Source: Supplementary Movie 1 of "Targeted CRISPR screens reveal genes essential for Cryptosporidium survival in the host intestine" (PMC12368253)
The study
The authors develop genetic tools for the intestinal parasite Cryptosporidium parvum and use them to ask what individual parasite genes contribute to infection. One is Cp23, which encodes an immunodominant antigen. In the Cp23-diCRE line, rapamycin triggers excision of Cp23.

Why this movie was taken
It is a control for the inducible knockout. A monolayer of human HCT8 intestinal epithelial cells was infected with Cp23-diCRE parasites and given only the DMSO vehicle, so Cp23 excision is not induced. Live imaging was done at 18 h post infection, around when parasites are expected to leave host cells. It is label-free phase contrast (40x/0.55 NA objective, heated stage at 37 °C), so grey levels carry no marker information. Single panel. Images were acquired at 25 frames per second in 1 h sessions from which short clips were made; the clip's playback speed is not stated, and many file frames are duplicates. There is no clock or scale bar in the frames shown. Player buttons and a dark band at the bottom of the first frame are screen-recording overlay.

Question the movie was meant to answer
How do parasites with Cp23 left intact behave around the time of egress, and do they move?

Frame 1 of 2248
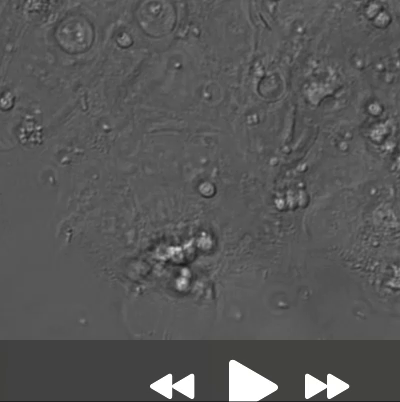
The system is a human HCT8 epithelial monolayer infected 18 hours earlier with *Cryptosporidium parvum*. In other work, the parasite lives beneath the host's apical membrane but outside its cytoplasm, in a vacuole bulging from the cell surface and fed through a feeder organelle. There each parasite grows into a meront and divides, typically into eight merozoites. These break out, glide on an actin-myosin motor beneath their own membrane, and invade nearby cells. Cp23 is an immunodominant antigen associated with the surface of these invasive stages, and what it contributes to infection is being tested. With DMSO alone the gene should stay intact, so this culture sets the baseline for egress and movement.

The host cells form a flat, low-contrast sheet with granular cytoplasm. Scattered over it are refractile round bodies, some single and some in tight clusters, including a large heap near the lower edge of the sheet. Some are probably meronts on the apical surface, but rounded or dying host cells and residual oocysts could look similar without a label. Several small, slender bodies near the heap and on the sheet are the right general shape for free merozoites, though debris is possible. A single frame cannot show whether any are motile or whether egress has begun.

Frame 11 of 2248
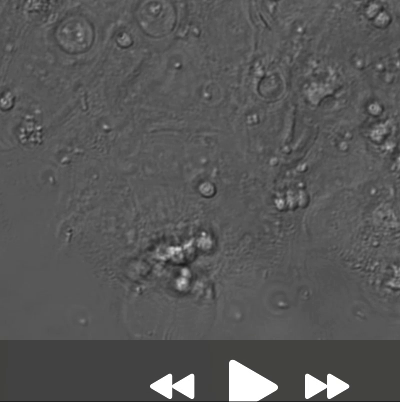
Neither the parasites nor the host cells visibly changed over these ten frames. The candidate meronts and the clusters kept their outlines, so no egress is seen here, and the slender bodies near the heap and on the sheet held both position and orientation.

This says nothing about whether those bodies are alive, because the recorded player still shows its play symbol and the picture is essentially the same one held throughout. Resting merozoites, parasites still attached to host cells and inert debris all remain possible.

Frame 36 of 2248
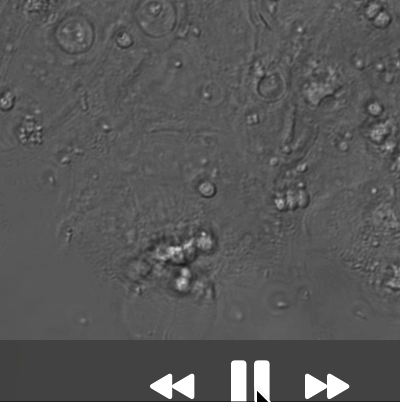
The parasites and host cells show no change that can be read as biology here, because the recorded player was apparently still paused until about frame 32, when its control switches from play to pause. The candidate meronts, the heap and the slender bodies keep the same outlines and positions throughout, as a held image would.

Observation of the living culture effectively starts about now, and the few frames since then are too brief to test for egress or gliding. The positions seen so far can serve as the starting point for judging which bodies later move under their own power and which merely drift.

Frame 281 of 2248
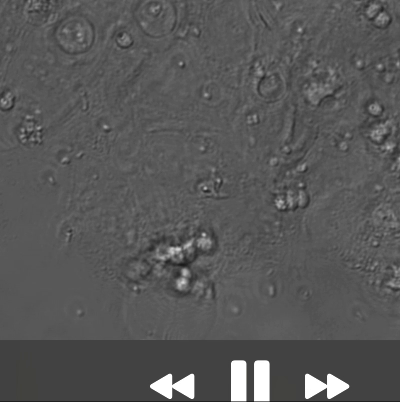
A meront egressed in this interval: the isolated round body on the monolayer above the heap opened and released what are almost certainly merozoites. It kept a smooth outline to about frame 118, looked more textured inside by 159, became lobed by 189–199 and had split by 240. By 281 its dense sphere is gone, leaving a few separate slender bodies at the same site. This supports reading that body as a mature meront, since a dying host cell or an oocyst would not be expected to unpack this way.

Its contents rearrange before the sphere comes apart: picture-to-picture change inside it rises about five-fold between 161 and 201, and further once it splits, while neighbouring clusters stay at their baseline. The merozoites therefore probably stir before the vacuole and host membranes give way fully, most likely by their own actin-myosin motor, though swelling could contribute. They have barely left the site, so gliding is not yet shown. Egress is local. A slender body beyond the sheet edge turns and shifts slightly, which passive tumbling in the medium could explain.

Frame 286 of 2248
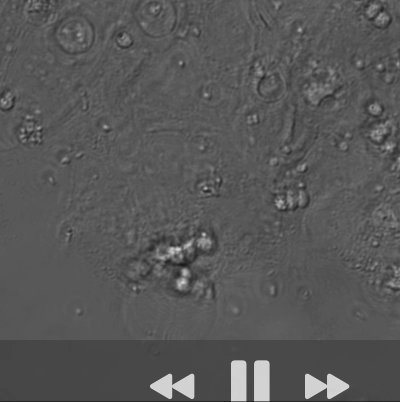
The newly released merozoites are still shuffling at the egress site rather than leaving it. Within five frames the slender bodies changed their arrangement: the upright one on the outer side became less distinct, while another now lies more nearly flat beside it, and the group looks slightly more compact.

Slender bodies in the medium beyond the sheet edge shifted only slightly over the same frames, and the neighbouring clusters held still, so drift of the whole culture does not explain the rearrangement. The merozoites are probably flexing or pivoting under their own motor, perhaps while still tethered to each other, to the residual body or to remnants of the vacuole. Tilting through focus or recoil of torn membranes could contribute. No merozoite travels along the host surface, so gliding remains unshown, and no second meront opens.

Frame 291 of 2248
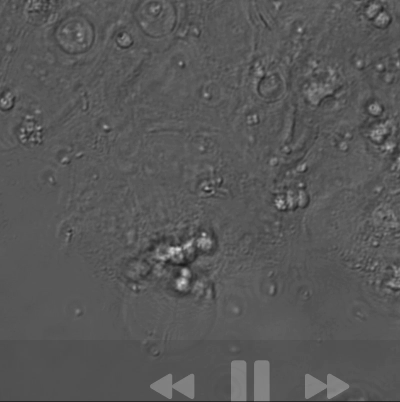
The released merozoites are still rearranging at the egress site, and the group is now looser. The upright body on the outer side no longer stands out as it did, and slender bodies now reach a little further outward on that side, away from the brightest part of the group. The slight compaction noted at frame 286 was therefore not a trend: the merozoites shift back and forth rather than contracting or dispersing steadily.

The heap and the neighbouring clusters hold their places, so this is local movement. It probably reflects merozoites pivoting or flexing under their own motor while some remain attached to each other or to vacuole remnants, although passive tumbling after release could look similar. None has clearly left the site, so gliding is still not shown, and no other candidate meront opens. Faint bodies in the medium near the lower edge became visible only because the player overlay faded; they are not new arrivals.

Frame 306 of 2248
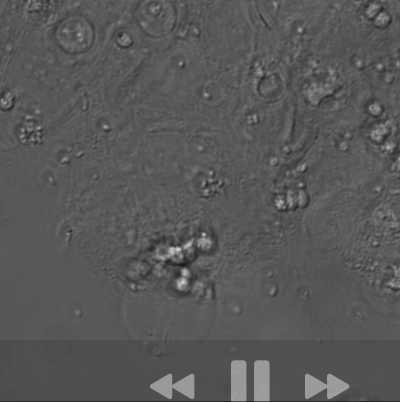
The released merozoites regroup sharply at the egress site: the slender, mostly flat-lying bodies give way to a rosette-like cluster of short, nearly round profiles that reaches further toward the upper monolayer. The arrangement holds until about frame 296, is changing by 301 and is clearly different by 303. Neighbouring clusters stay sharp and fixed, so a focus change across the whole culture does not explain it.

The merozoites have probably tipped so that several are seen nearly end-on, rather than shortened. Their own motor could drive this while they remain attached to one another, to a residual body or to vacuole remnants, but relaxation of those remnants could also reorient them. The outermost profile may not be one of them, because a small body has sat just there, beside the meront, since before it opened.

The slender body in the medium tilts and shifts only slightly across the switch, consistent with passive tumbling and against a large skip in playback. No merozoite visibly glides away, and no second meront opens.

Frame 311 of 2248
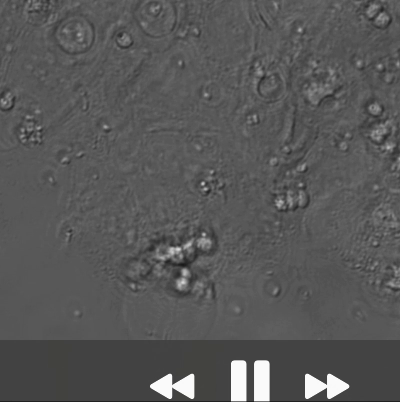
The released merozoites keep shifting at the egress site, so the rosette of frame 306 was a brief arrangement rather than a settled one. By frame 308 its evenly contrasted, rounded profiles have already changed. By 311 two bright, compact profiles stand side by side on the side away from the neighbouring cluster, while several others are fainter and harder to separate.

The merozoites are probably still pivoting, some tipping nearly end-on and others lifting out of focus. The repeated changes in arrangement fit motor-driven movement of loosely tethered parasites better than a single recoil of torn membranes, although Brownian jostling remains possible. The fading profiles do not show that any parasite has left or invaded, and none can be followed travelling along the host surface.

The slender body in the medium beyond the sheet shifts slightly, as drift would produce. The heap and neighbouring clusters stay put, and no second meront opens.

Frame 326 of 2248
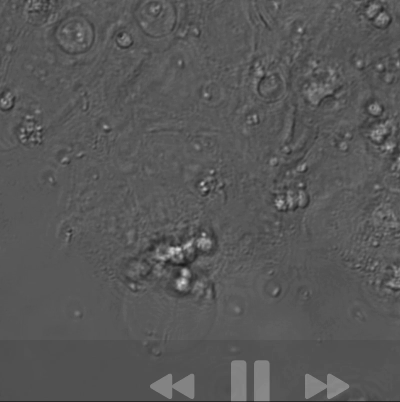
The released merozoites are still together at the egress site and still changing posture, with no sign of dispersal. The two compact profiles that stood out at frame 311 hold to about 321; by 326 the one nearer the heap is broader and flatter. Fainter profiles remain distinguishable around them, including a thin one on the side facing the neighbouring cluster, so those that had dimmed were probably out of focus or tipped, not gone. Continued pivoting of loosely held parasites remains the likeliest reading, but changes this small could also be Brownian jostling.

A small slender body in the medium beyond the sheet, beside a larger rounded one, lies nearly flat until about 319 and appears shorter and tilted by 326. It turns almost in place while its neighbour holds still, as passive tumbling would produce, though a weakly active free merozoite is possible. No parasite glides along the host surface, and no second meront opens.

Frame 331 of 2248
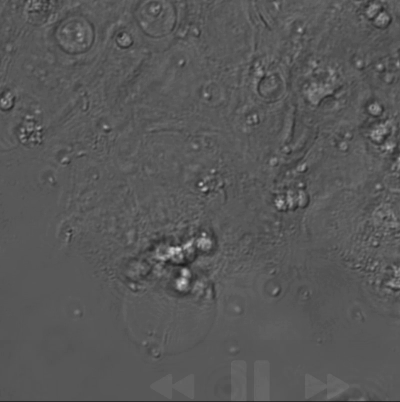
The released merozoites remain gathered at the egress site and keep changing posture slightly. Of the two bright profiles on the outer side, one stays compact while the one nearer the heap lies flatter; the small body toward the upper monolayer is unchanged. This could be continued pivoting or Brownian jostling. No parasite leaves along the host surface, and no second meront opens.

As the player overlay fades, the lower rim of a large, thin-walled sphere attached to the heap becomes visible. Its upper part was already faintly present, so it did not form in this interval. It is probably a swollen membrane bleb from a damaged host cell, which suggests that the heap includes dying epithelial cells, whether injured by infection or by culture stress. The small bodies near its far rim may be stuck to it or caught inside, so their stillness is poor evidence about whether free merozoites can move.

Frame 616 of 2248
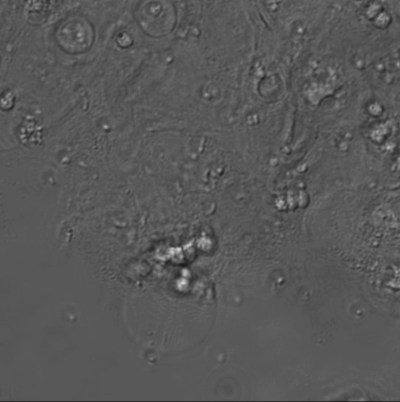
The egressed merozoites now disperse, and at least three of them glide. By frame 381 the compact group has loosened into distinct slender, curved bodies. One leaves toward the outer end of the heap and advances along a continuous, bending path of about four to five body lengths by 517. A second leaves toward the upper monolayer by 433, curves across the nearby host outline, turns back and by 577 has run a loop of more than five body lengths, ending within about one of where it was first clearly free. A third slides away toward the heap between 525 and 577.

Each advances along its own curved body in short runs and pauses, while the host cells stay fixed and floating bodies shift at least ten times less per frame. That is the pattern expected of gliding by the parasite's actin-myosin motor, and neither flow nor diffusion would readily give a directed run and a return loop side by side. Their speed stays unknown because playback is.

Whatever held the group, perhaps vacuole remnants or a residual body, has given way for most but not all, since a small group remains at 616. The looping merozoite now rests upright. Some bodies fade from focus, so invasion cannot be inferred. No second meront opens.

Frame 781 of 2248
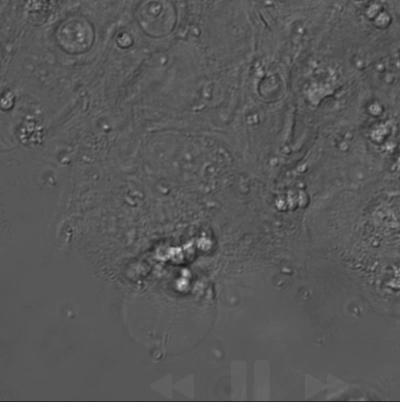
One egressed merozoite glides again. The upright parasite toward the upper monolayer, the one that looped there earlier, turns and curls in place until about frame 681. It then runs a tight arc past the end of the host outline and back over the upper monolayer by 763, about three to four body lengths, and pauses there to 781. It can be followed through closely spaced frames and moves along its own curved body, so this is best read as a second run of actin-myosin gliding after a rest: the parasite moves in bouts.

Others behave likewise or stay put. The merozoite that had reached the outer end of the heap turns back by roughly one and a half body lengths by 681, and another slides up beside it, so that by 770 the two are curled together above the heap. The one nearest the heap's other end tips from curved to nearly round without travelling far. At least two curved merozoites remain at the egress site. The slender body in the medium turns and drifts, probably passively. Host clusters stay fixed, and neither invasion nor a second egress is visible.

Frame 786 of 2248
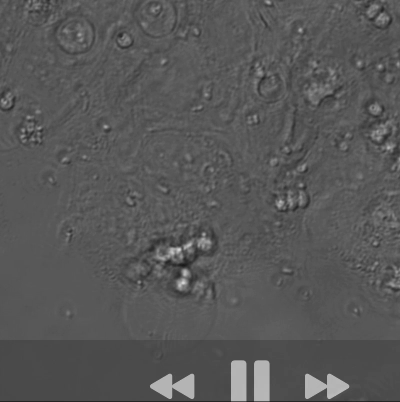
The merozoites make only small local adjustments over these five frames, so the parasite that had just glided over the upper monolayer is still pausing. The small group just above the heap looks more curled and compact, and the slender body deeper over the monolayer appears shorter and flatter while staying nearly in place. Pivoting or bending by motile parasites that are pausing could explain this, but so could tilt through focus or Brownian jostling. None makes a clear advance.

Small bodies in the medium shift slightly, as drift would produce, while the heap and attached clusters hold still. The player controls reappear here, so elapsed time is uncertain and even these small changes should not be turned into speeds. The large bleb only looks fainter under the overlay; it has not visibly collapsed. No second meront opens, and no merozoite can be seen invading.

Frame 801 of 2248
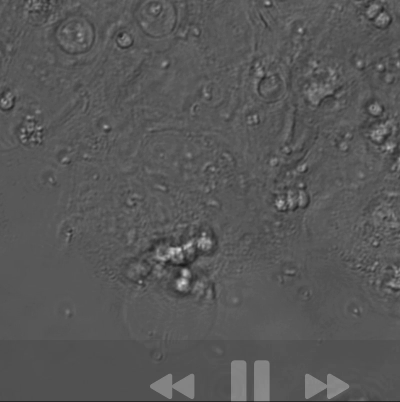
The merozoite lying deeper over the monolayer, the one that had just glided there, now turns through a large angle without travelling. It lies nearly flat at frame 786, is visibly curved by 791, and stands upright as a short arc by 801, with its position barely shifted. The swing goes mostly one way and passes through a bent form, so the parasite is probably flexing and pivoting with its own motor while one end touches the host surface. Rotational Brownian motion or tilt through focus could still produce it. Either way, this looks like a pause with reorientation between runs.

The group just above the heap opens slightly from its tight curl but stays put, and two curved merozoites remain at the egress site. In the medium, the pair of slender bodies shifts only slightly, as drift would produce. The host clusters and candidate meronts are unchanged, with no new egress or visible invasion.

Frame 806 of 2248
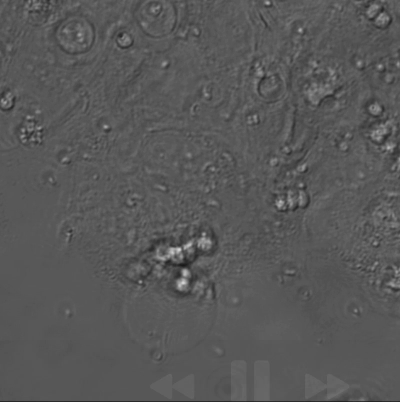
The parasites and host cells show no biological change over these five frames. The merozoite that had just swung upright over the monolayer keeps its short arc shape and position, and the curled group above the heap holds the same posture. Almost the whole stretch is one picture held, so very little real time has passed, and the stillness says nothing about whether they have lost motility or attached to a host cell.

The heap's large bleb again shows a continuous lower rim as the player overlay clears, which confirms that its membrane stayed intact and had only been masked. No parasite glides or visibly invades, and no second meront opens.

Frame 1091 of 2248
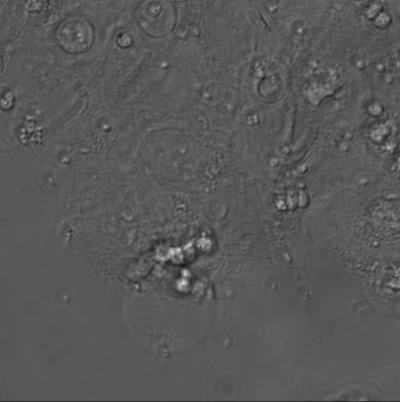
The egressed merozoites glide once more and begin to settle. The one over the upper monolayer, followed without a gap, runs further from the egress site between about 845 and 917, coils into a ring by 949, then glides back between 981 and 1061. After about five body lengths in all it ends hooked at the rim of the large host outline by 1091. Floating bodies meanwhile drift slowly with no such reversals, so this third bout is best read as motor-driven gliding.

Above the heap, the curled group uncoils into a straight line by 901, then breaks up by 917. One member travels about two body lengths toward the heap, takes up an arched pose by 997 and keeps it to 1091, and another lies low beside the heap's outer end. Both may be resting on or attached to host cells, though no invasion can be seen.

The pair at the egress site curls together by 901 and uncurls by 949. One then fades or leaves, while at least one bent, bright merozoite still turns there to about 1080. Whatever holds the last parasites is therefore not entirely gone. No second meront opens.

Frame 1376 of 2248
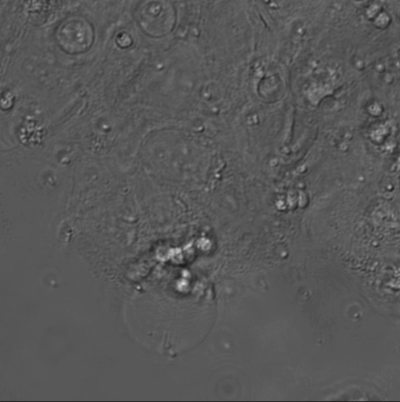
The merozoite that ended hooked over the monolayer now reorients repeatedly without travelling. It looks like a compact dot at frame 1139, a tilted rod by 1186, nearly flat at 1281, almost end-on at 1329, and a short rod again at 1376, all within about a body length. After three gliding bouts it has settled at the rim of the host outline. Its motor may be pivoting it while one end touches the host, but rotational diffusion of a tethered or settled cell would look much the same.

In the granular patch between it and the heap, near the egress site, bright bodies sharpen and rearrange into two compact profiles by 1376. At least one merozoite probably never left that site, or returned to it, and is still moving there.

The arched merozoite above the heap keeps its place throughout and only tilts from about 1321, which supports a parasite held to the host surface. A second arched body, nearer the heap's end, tips to a dot by about 1141 and then blurs, as one floating just above the sheet would. The candidate meronts stay closed, and no invasion is visible.

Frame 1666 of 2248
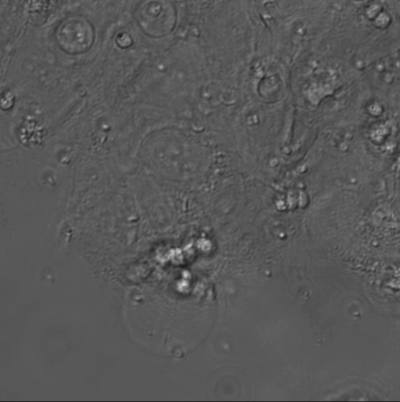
The released merozoites stay near their landing places and mostly turn there, so the gliding seen earlier has largely stopped. The hooked merozoite beside the large host outline straightens, then lies flat and cup-shaped from about frame 1521, barely shifting. The arched merozoite that had settled above the heap straightens and swings upright by about 1430–1473 and holds that pose to 1666, on the same spot it reached earlier. Both are probably resting on or attached to the host surface, but no invasion is visible.

The bodies in the granular patch keep changing between rod, end-on dot and faint granules, which supports at least one still-mobile merozoite there.

One small, compact body beyond the heap advances about one to two merozoite lengths toward the neighbouring cluster, gradually and with small reversals. It is round, as a merozoite seen end-on would also be, but another small body in the medium shifts similarly, so drift or diffusion is at least as likely as slow motility. A curved body over the upper monolayer hooks, coils into a ring by about 1650 and reopens, shifting about one body length, so at least one parasite there still flexes strongly. No second meront opens.

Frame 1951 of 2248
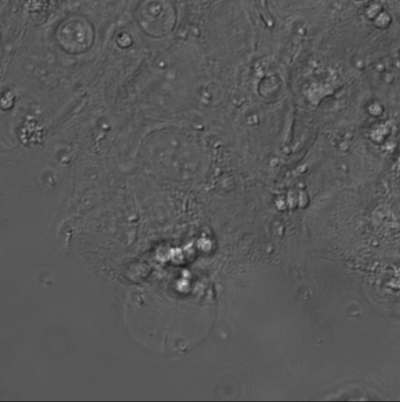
The merozoites still on the monolayer keep turning in place, with no sustained glide. The clearest is at the upper end of the granular patch beside the large host outline: it is curved by frame 1713, hooked at 1761, a straight, flat-lying rod from 1809 to 1856, then compact by 1951. This strengthens the case for a live parasite in that patch, probably pivoting or flexing under its motor, although tilting of a tethered cell remains possible. The cup-shaped merozoite at the outline's edge also tips and flattens again without leaving.

A compact round body below the neighbouring cluster becomes a short upright rod by 1951, so some such round bodies are probably merozoites seen end-on. Another small body beyond the heap advances toward that cluster by roughly two merozoite lengths, but a faint out-of-focus body moves similarly, so local drift above the sheet is likely.

No invasion or second egress is visible.

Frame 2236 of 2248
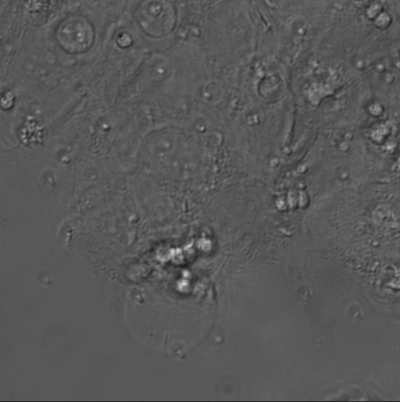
The free merozoites still in view keep bending and turning close to where they settled, and the recording nears its end without a further glide. The cup-shaped merozoite at the host outline tips from flat through a small cup at frames 2046–2093 to a compact, probably end-on profile by 2141, which persists to 2236. The one topping the granular patch straightens into a rod by 2093, then gives way to a broad, faint arc along the outline. That could be a flattened merozoite or a small host membrane bulge. Above the outline, another merozoite comes into view as a dot, lies down as a long rod by 2093, hooks by 2141 and fades by 2236. It shifted only about one to two body lengths, perhaps by tipping end over end.

These bent forms fit live, flexing parasites, though tilt and diffusion remain possible. The upright merozoite above the heap has held its pose since about 1473, after travelling there, so it is probably attached or has stopped moving rather than debris. Overall, this control shows one egress, then dispersal by gliding in bouts, then settling; invasion and a second egress were not seen.

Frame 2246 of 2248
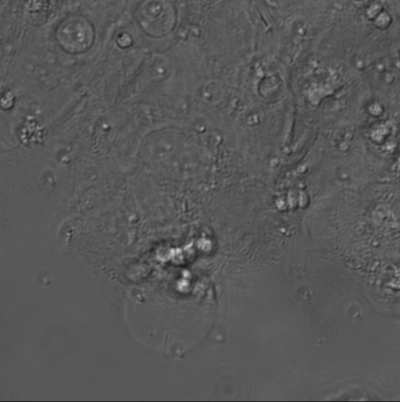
At least one merozoite is still changing posture as the recording ends, without leaving its site. The broad arc at the upper end of the granular patch, along the large host outline, is still open at frame 2239 but has become a short, compact hook by 2244. So quick a change makes a merozoite tipping or curling more likely than the host membrane bulge I allowed for at 2236, though a retracting bulge is not excluded. The slender body below the neighbouring cluster also goes from lying nearly flat to a bright dot with a short tail, probably tilting toward end-on. Motor-driven pivoting or rotational diffusion could explain either.

The compact merozoite on the outline and the upright one above the heap hold their poses, while a small body beside the large bleb shifts slightly, consistent with drift. Candidate meronts stay closed, and no glide or invasion is seen in these last frames, so the control ends with settled parasites reorienting in place after their earlier runs.

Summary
*Cryptosporidium parvum* divides inside a vacuole at the apical surface of a gut epithelial cell. Its merozoites must break out and reach new host cells, in other work on the invasive stages by gliding on an actin-myosin motor (PMC10412601).

Here, the player was apparently paused until about frame 32. One meront, smooth until about 118, began to stir inside between 161 and 201, was lobed by 199 and had split by 240, leaving slender bodies by 281. These almost certain merozoites shuffled together at the site beyond frame 331, probably still loosely held, and loosened by 381. At least three then glided away. One advanced four to five body lengths toward the heap by 517. Another ran a loop of more than five body lengths over the upper monolayer by 577, rested, ran again between 681 and 763, and made a third bout of about five body lengths between 845 and 1091.

From about 1100 to 2246, those still visible mostly bent, turned or tipped where they had settled, one at the rim of a large host outline and one above the heap. Other candidate meronts stayed closed, and no invasion was seen. Times are file frames, because playback speed is unknown.

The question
The movie answers this well for behaviour. Egress is clear: the intact body at frame 1 has become a group of merozoites by 281–291. Movement is also clear, and some of it is gliding: individual merozoites can be followed without a gap along curved, directed paths (381–577, 681–763, 845–1061). They move along their own bodies in runs and pauses and sometimes turn back, while host cells stay fixed and floating bodies shift at least ten times less per frame. Flow or diffusion would not readily give this. After about 1100 the movement is mostly pivoting in place, which diffusion of a tethered cell could also produce.

True speeds cannot be given. Cp23 is presumed intact from the DMSO treatment, not shown here, and one egress cannot say whether Cp23 affects either process. The companion DMSO movie also shows merozoites leaving an opened meront in runs. In the two rapamycin movies a meront opens too and a few merozoites move off, but many are still near the site at the end. With two movies per condition and unknown playback speeds, that difference is only a lead.

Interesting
1. The merozoites stayed clustered well after the meront opened (281 to about 380), and a few lingered past 1000. A residual body or vacuole remnants may tether them. I am confident of the delay, less so of the cause. Membrane and parasite labels with timed imaging, with and without an actin inhibitor, would separate tethering from weak motility.

2. One meront opened while neighbouring candidates stayed closed. Egress may follow each parasite's own maturity rather than a signal spreading from nearby rupture. Confidence is low, since some candidates may not be meronts. Nuclear and calcium reporters across many meronts would test this.

3. A large oval host outline beside the egress site, probably a nucleus, was only a faint arc at first, gained contrast soon after egress and is nearly complete by about 900. Rounded bodies elsewhere kept their sharpness, so a focus shift of the whole field is unlikely. The host cell may be responding to the rupture, although passing merozoites or a local change in height could contribute; my confidence is low to moderate. Membrane and nuclear dyes, a permeability dye and z-stacks, compared with uninfected neighbours, would distinguish these.

